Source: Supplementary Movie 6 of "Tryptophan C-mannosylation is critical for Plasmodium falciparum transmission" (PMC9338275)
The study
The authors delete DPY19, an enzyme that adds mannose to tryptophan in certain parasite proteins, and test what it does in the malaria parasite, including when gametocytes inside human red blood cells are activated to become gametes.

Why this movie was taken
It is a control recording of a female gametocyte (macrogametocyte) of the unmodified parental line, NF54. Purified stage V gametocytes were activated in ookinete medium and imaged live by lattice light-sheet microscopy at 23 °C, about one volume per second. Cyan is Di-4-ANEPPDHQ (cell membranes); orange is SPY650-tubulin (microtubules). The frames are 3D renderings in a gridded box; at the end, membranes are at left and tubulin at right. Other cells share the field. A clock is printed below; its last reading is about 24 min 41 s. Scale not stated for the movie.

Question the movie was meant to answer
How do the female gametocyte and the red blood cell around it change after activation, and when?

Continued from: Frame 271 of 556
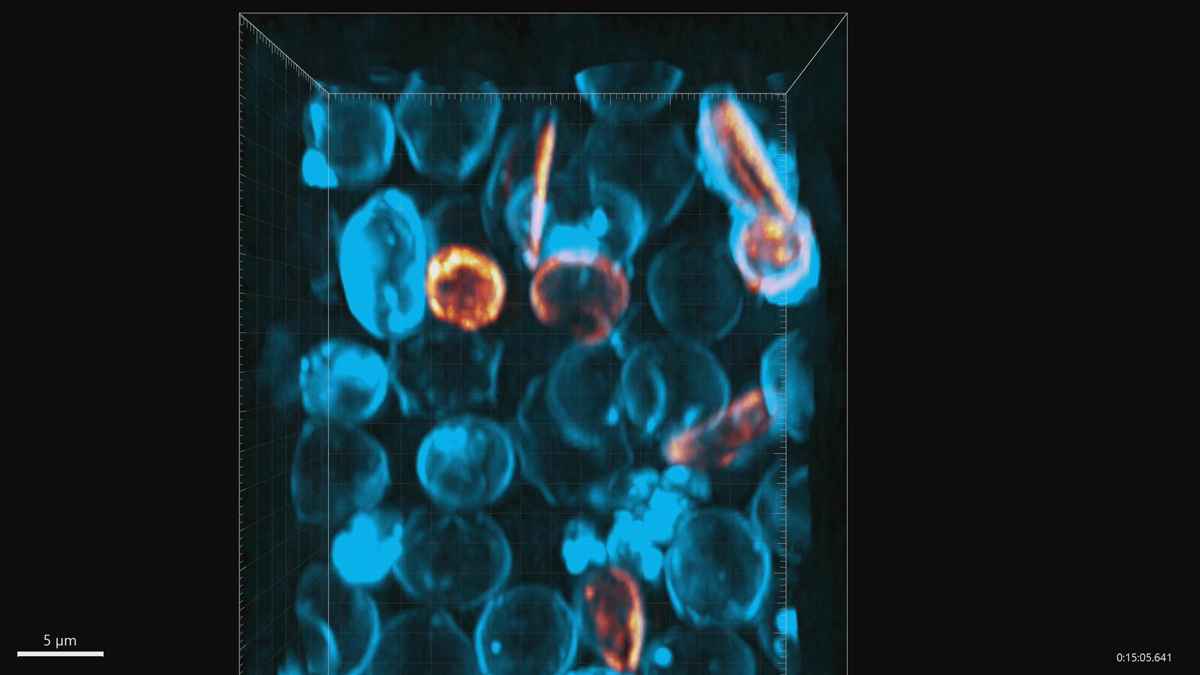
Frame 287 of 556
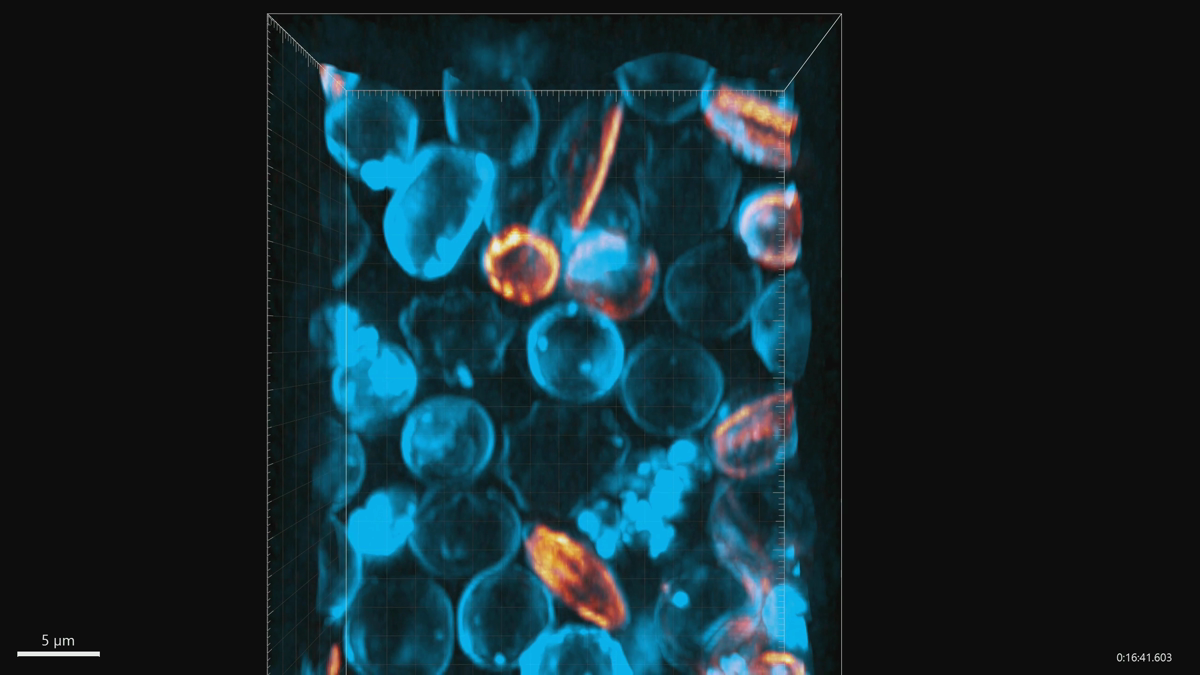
The egressed female has not freed itself from its host membrane: nearly six minutes after it slipped out, the clump and the ghost are still attached. The clump rolls from the pole onto the parasite's near face by about 15 min 36 s, then lies over one shoulder to 16 min 42 s. A thin rounded membrane is seen around and beyond the clump again by about 16 min 24 s, partly crossed by the tip of the edge-on gametocyte. That gametocyte's own host membrane bows from its other flank, so the dome is probably still the female's ghost.

The parasite stays spherical with dim, patchy SPY650-tubulin and no axoneme. The small bulge at 15 min 06 s does not persist, so it was probably a passing view of a cortical patch.

The brighter rounded cell drifts against the female and keeps its strong tubulin rim, but contact alone does not indicate fertilisation. Nearby elongated gametocytes turn to show several lengthwise tubulin strands, which suggests their cortical arrays persist. Blebs also appear beside a membrane-bright cell without tubulin, again showing that blebbing is not specific to egress.

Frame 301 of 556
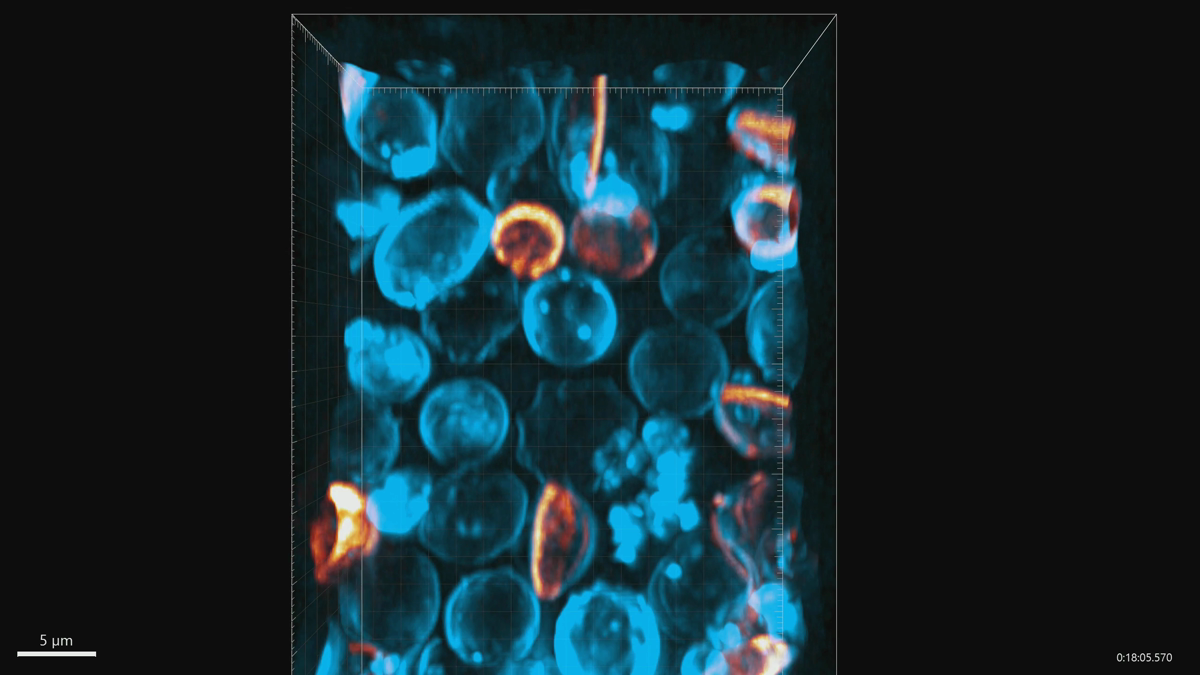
The egressed female remains attached to its host membrane about seven minutes after slipping out. Between 16 min 42 s and 18 min 06 s the clump passes from the shoulder and face to one pole, beside the end of the edge-on gametocyte. The parasite has probably rolled again, because it stays about 5 µm across and no membrane is visibly shed. Its SPY650-tubulin is now dim and mottled across the exposed face, without an axoneme. Uncovering this face could account for that, so further microtubule loss is not established.

Two unrounded gametocytes turn to show that their tubulin is lopsided: a thick bundle runs along one straight side, with a bowed outline opposite. The edge-on gametocyte may have the same architecture. In other work, the straight side of D-shaped stage II/III gametocytes carries the subpellicular microtubules, which are dismantled by stage V (PMC9419145), so immaturity might explain their failure to round.

The brighter rounded cell's rim becomes thicker on one side, probably through turning.

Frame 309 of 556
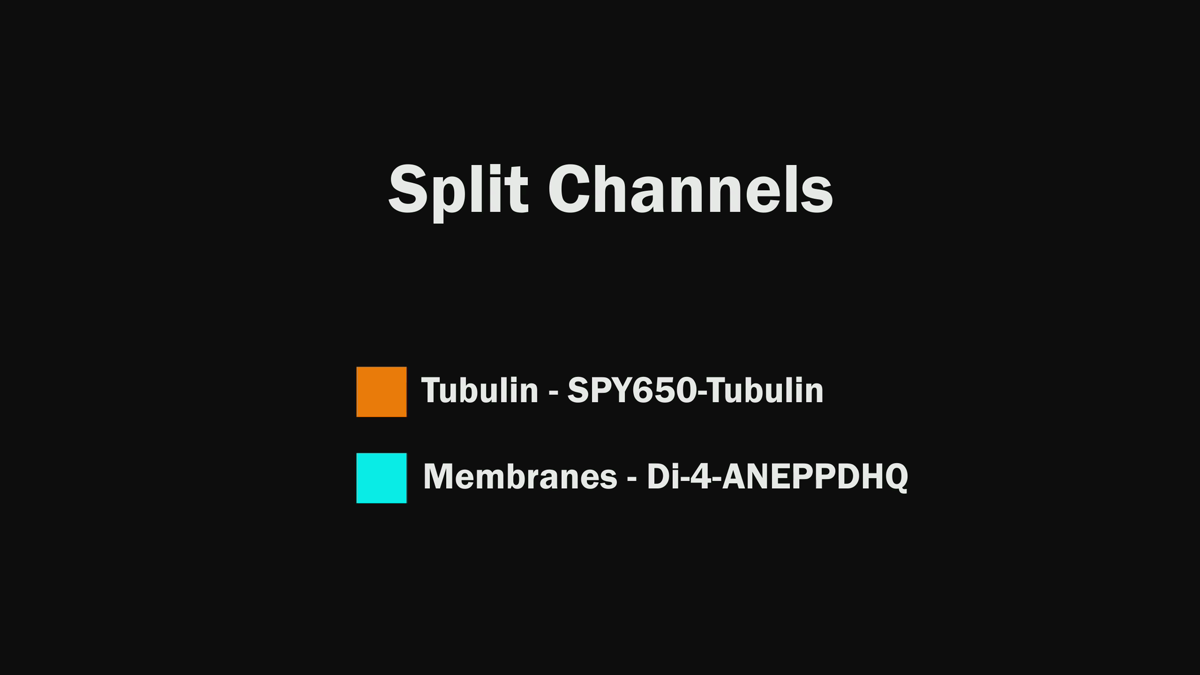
The parasite shows no new behaviour here, because the merged view has ended and a card introduces the two labels separately. At the last reading, about 18 min 06 s, the female was a sphere with dim, mottled tubulin, outside its red cell but with its membrane clump still attached, so complete separation from the host remnant has not been seen.

Separate views can test two points. Di-4-ANEPPDHQ alone should show whether the swollen outline around the rounded female is unbroken until about 11 min, and whether the blebs lie within it. It labels membranes generally, however, so it may not separate the host, vacuole and parasite membranes where they lie close together. SPY650-tubulin alone should show whether the cortical signal really falls after rounding or was partly masked by overlying membrane, and whether the clump lacks tubulin, as vesiculated membrane probably would. The clock must show whether this section replays the same events or continues them.

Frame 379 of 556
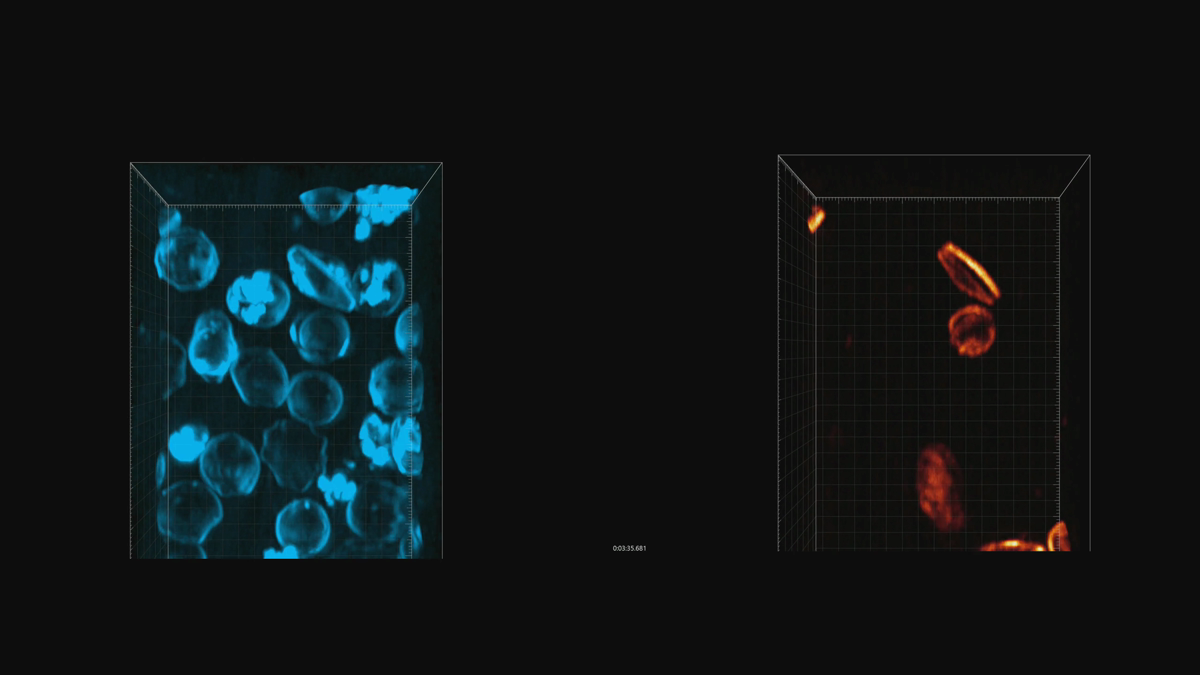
The clock shows a replay: the female is a tapered spindle at 0 min 48 s, a sphere by 2 min 06 s, and still a sphere at 3 min 36 s. Seen separately, its host membrane does not appear to shrink evenly around it. At 2 min 06 s Di-4-ANEPPDHQ shows a crescent on one flank, and by 3 min 36 s arcs flank two opposite sides, one standing clear of the surface. SPY650-tubulin fills the sphere but not that outer arc, which supports slack host membrane left as the parasite rounded, though contact with a neighbour or an early opening cannot be excluded.

No bleb clump sits on the female yet, so the later one probably formed or gathered afterwards. Several tubulin-free neighbours already carry dense, lobed membrane, however, so such clumps are not specific to egress.

Tubulin stays in a patchy rim with short curved strands, without overlying membrane label, so cortical polymer does appear to survive rounding. The adjacent unrounded gametocyte again shows its one-sided bundle.

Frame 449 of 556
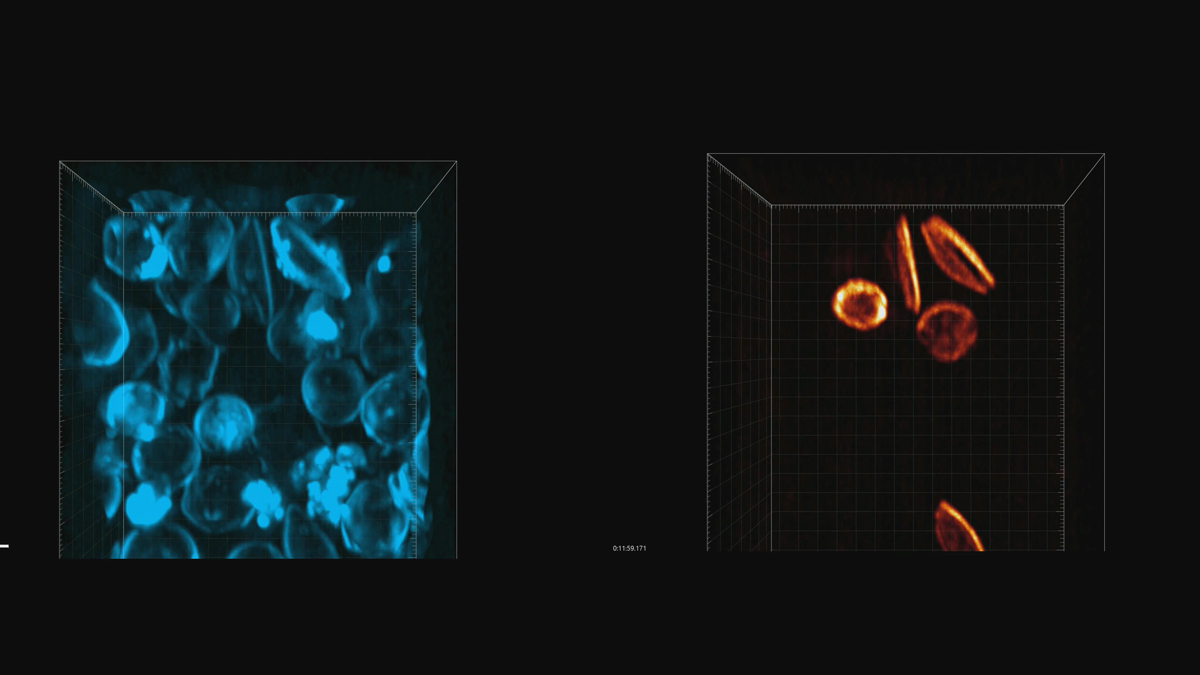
The separate views confirm that the female's host membrane is remodelled and then left behind, several minutes after rounding. At about 7 min 47 s Di-4-ANEPPDHQ shows a smooth outline close to the parasite, with a brighter crescent. By 9 min 11 s a few blebs sit on one flank. Around 10 min the outline swells into a larger, apparently complete sphere with the blebs inside it, which fits vesiculated vacuole membrane within an intact red cell membrane. At about 11 min 06 s the parasite is beside this membrane instead of inside it, leaving a round empty ghost with the clump at the junction. SPY650-tubulin shows no matching mass in the clump or the ghost, so neither is likely to be extruded parasite cytoplasm. The pore and the moment of vacuole rupture are not resolved directly.

The parasite stays spherical, with a dim, patchy tubulin rim and no axoneme. A notch in that rim near 10 min 35 s is gone at the next view, so it probably reflects rotation.

The brighter gametocyte gives a useful contrast: it rounds from a lemon shape between about 5 and 9 min, yet has no obvious swollen envelope or bleb clump by 11 min 59 s. Rounding therefore does not immediately produce egress. The unrounded neighbour keeps its one-sided bundle despite blebs along its flank.

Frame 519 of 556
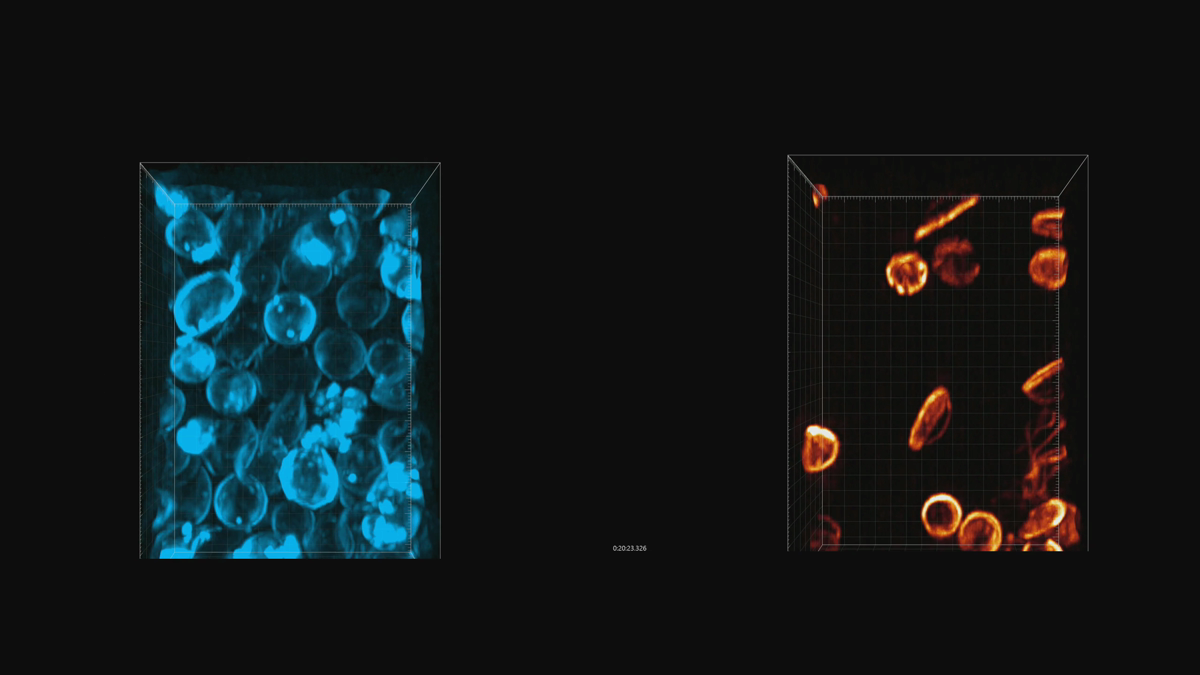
The egressed female still carries its host ghost at 20 min 23 s, over nine minutes after slipping out, so release and complete shedding are separable. The clump broadens and becomes lobed near 14 min 45 s, then compacts again without detaching. The thin, tubulin-free dome stays on the side of the clump away from the parasite as the cell rolls, as a tethered ghost would, although the edge-on gametocyte crosses this area. The parasite stays spherical with dim, mottled SPY650-tubulin and no axoneme.

The brighter rounded cell shows strands across its interior again from about 19 min. They do not make it a male: in another NF54 recording from this study, a female that rounded but failed to egress has the same bright rim and interior strands. From about 17 min, wavy tubulin strands at the edge of the volume change shape from view to view. They are probably flagella of an exflagellating male, which emerge at about 16 min in another recording of this line, but their parent cell is unclear.

The edge-on gametocyte remains unrounded. The largest bleb cluster lacks tubulin, so it need not come from a gametocyte.

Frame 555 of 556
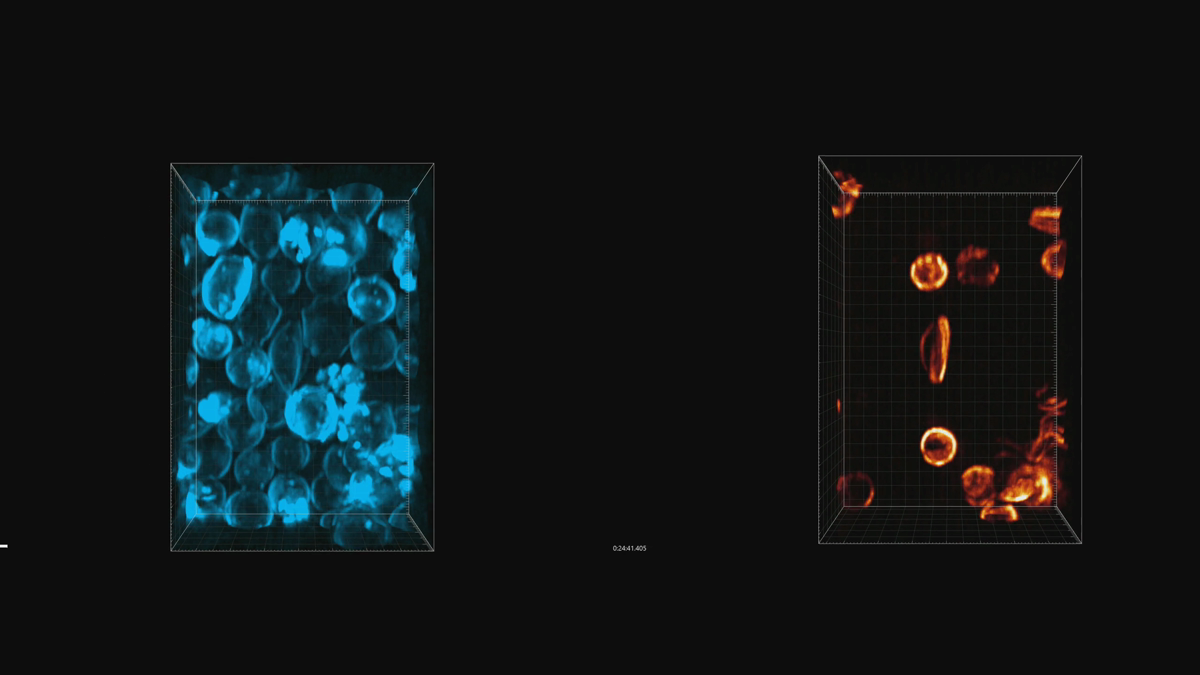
The egressed female ends the recording still carrying its host membrane at 24 min 41 s, almost 14 minutes after it slipped out. It remains spherical, with dim, mottled SPY650-tubulin and no axoneme, so some polymer or bound tubulin persists after release. The edge-on gametocyte drifts out of the volume by about 23 min, yet the rounded dome still extends beyond the clump. That gametocyte's red cell therefore does not explain the dome, and a tethered ghost is the best reading, although another erythrocyte could overlap. A second, tubulin-free clump drifts in alongside and is not new shedding.

The brighter rounded cell releases no flagella by the end, which argues against a productive male; a female that rounded without egress would fit. The wavy strands at the edge are probably male flagella, and a one-sided gametocyte stays elongated.

Overall, this female rounds by about 2 min, membrane blebs appear at about 9 min, the host envelope swells at about 10 min, and the parasite slips out at about 11 min with the ghost still tethered. Vacuole rupture and the pore itself are only inferred; fertilisation was not seen.

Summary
A female gametocyte must lose its elongated shape and escape the vacuole and red cell membranes before fertilisation. In other work, cGMP signalling, calcium release and egress-vesicle secretion drive this.

Here the NF54 female begins as a tapered spindle about 10 µm long with tubulin-rich tips. It becomes a sphere of 5–6 µm by about 2 min and then keeps that shape. SPY650-tubulin redistributes into a patchy rim and forms no axoneme, as expected for a female. Slack membrane, probably host, flanks the sphere for several minutes. From about 9 min, membrane blebs appear on one flank. By about 10 min the host membrane has swollen from under 6 to about 6.5 µm across, while the parasite's tubulin rim stays near 5.2 µm, and the blebs gather within it. Between about 10 min 54 s and 11 min 06 s the parasite slips out, leaving a round, empty ghost joined to it by the bleb clump. The order matches *P. berghei*, where the host cell swells and the vacuole membrane vesiculates before the red cell membrane opens (PMC5824807), so the blebs are probably vacuole membrane. Clump and ghost remain attached to the rolling parasite at 24 min 41 s. A brighter gametocyte rounds between about 5 and 9 min without visible egress, while one-sided gametocytes stay elongated.

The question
The movie answers the question for this cell. Rounding is clear: the spindle (frame 71) becomes a sphere by about 2 min (frames 95 and 379) and is unchanged at 5 min 24 s (frame 119). Host-membrane change is also clear: the outline is close and smooth until about 8 min 48 s, blebbed by 9 min 11 s (frame 161 soon after), swollen by about 10 min and empty beside the parasite at 11 min 06 s (frames 161–233 and 379–449). The ghost or its clump persists at 13 min 18 s and 24 min 41 s (frames 253 and 555).

The pore and vacuole rupture are inferred, because one membrane dye labels all the membranes. The clock may not start at activation, and this is one cell.

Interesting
1. The host ghost stays attached for almost 14 minutes after the parasite slips out. Adhesion, or the vesiculated membrane at its mouth, could hold it and might hinder male access. Attachment is fairly certain; the cause and consequence are guesses. Labelling host glycophorin, a vacuole-membrane protein and the gamete surface would also show which membrane forms the blebs; adding males or applying gentle flow would test the consequence.

2. Tubulin signal persists at the cortex after rounding and release. Residual microtubules may no longer hold shape, or the dye may stabilise polymer. Persistence is clear; its meaning is uncertain. Expansion microscopy of fixed, dye-free cells over time would distinguish these, alongside an inner membrane complex marker.

3. Gametocytes in the same medium respond unevenly. The one-sided bundle cells may be immature, while the brighter cell rounds but shows no swollen envelope or bleb clump through 11 min 59 s and releases no flagella. It resembles the female in the authors' NF54 recording of failed egress, so rounding and egress may be separable steps. The difference is clear, but immaturity is only moderately supported and the brighter cell's sex is unknown. Stage and sex reporters with calcium imaging would help.

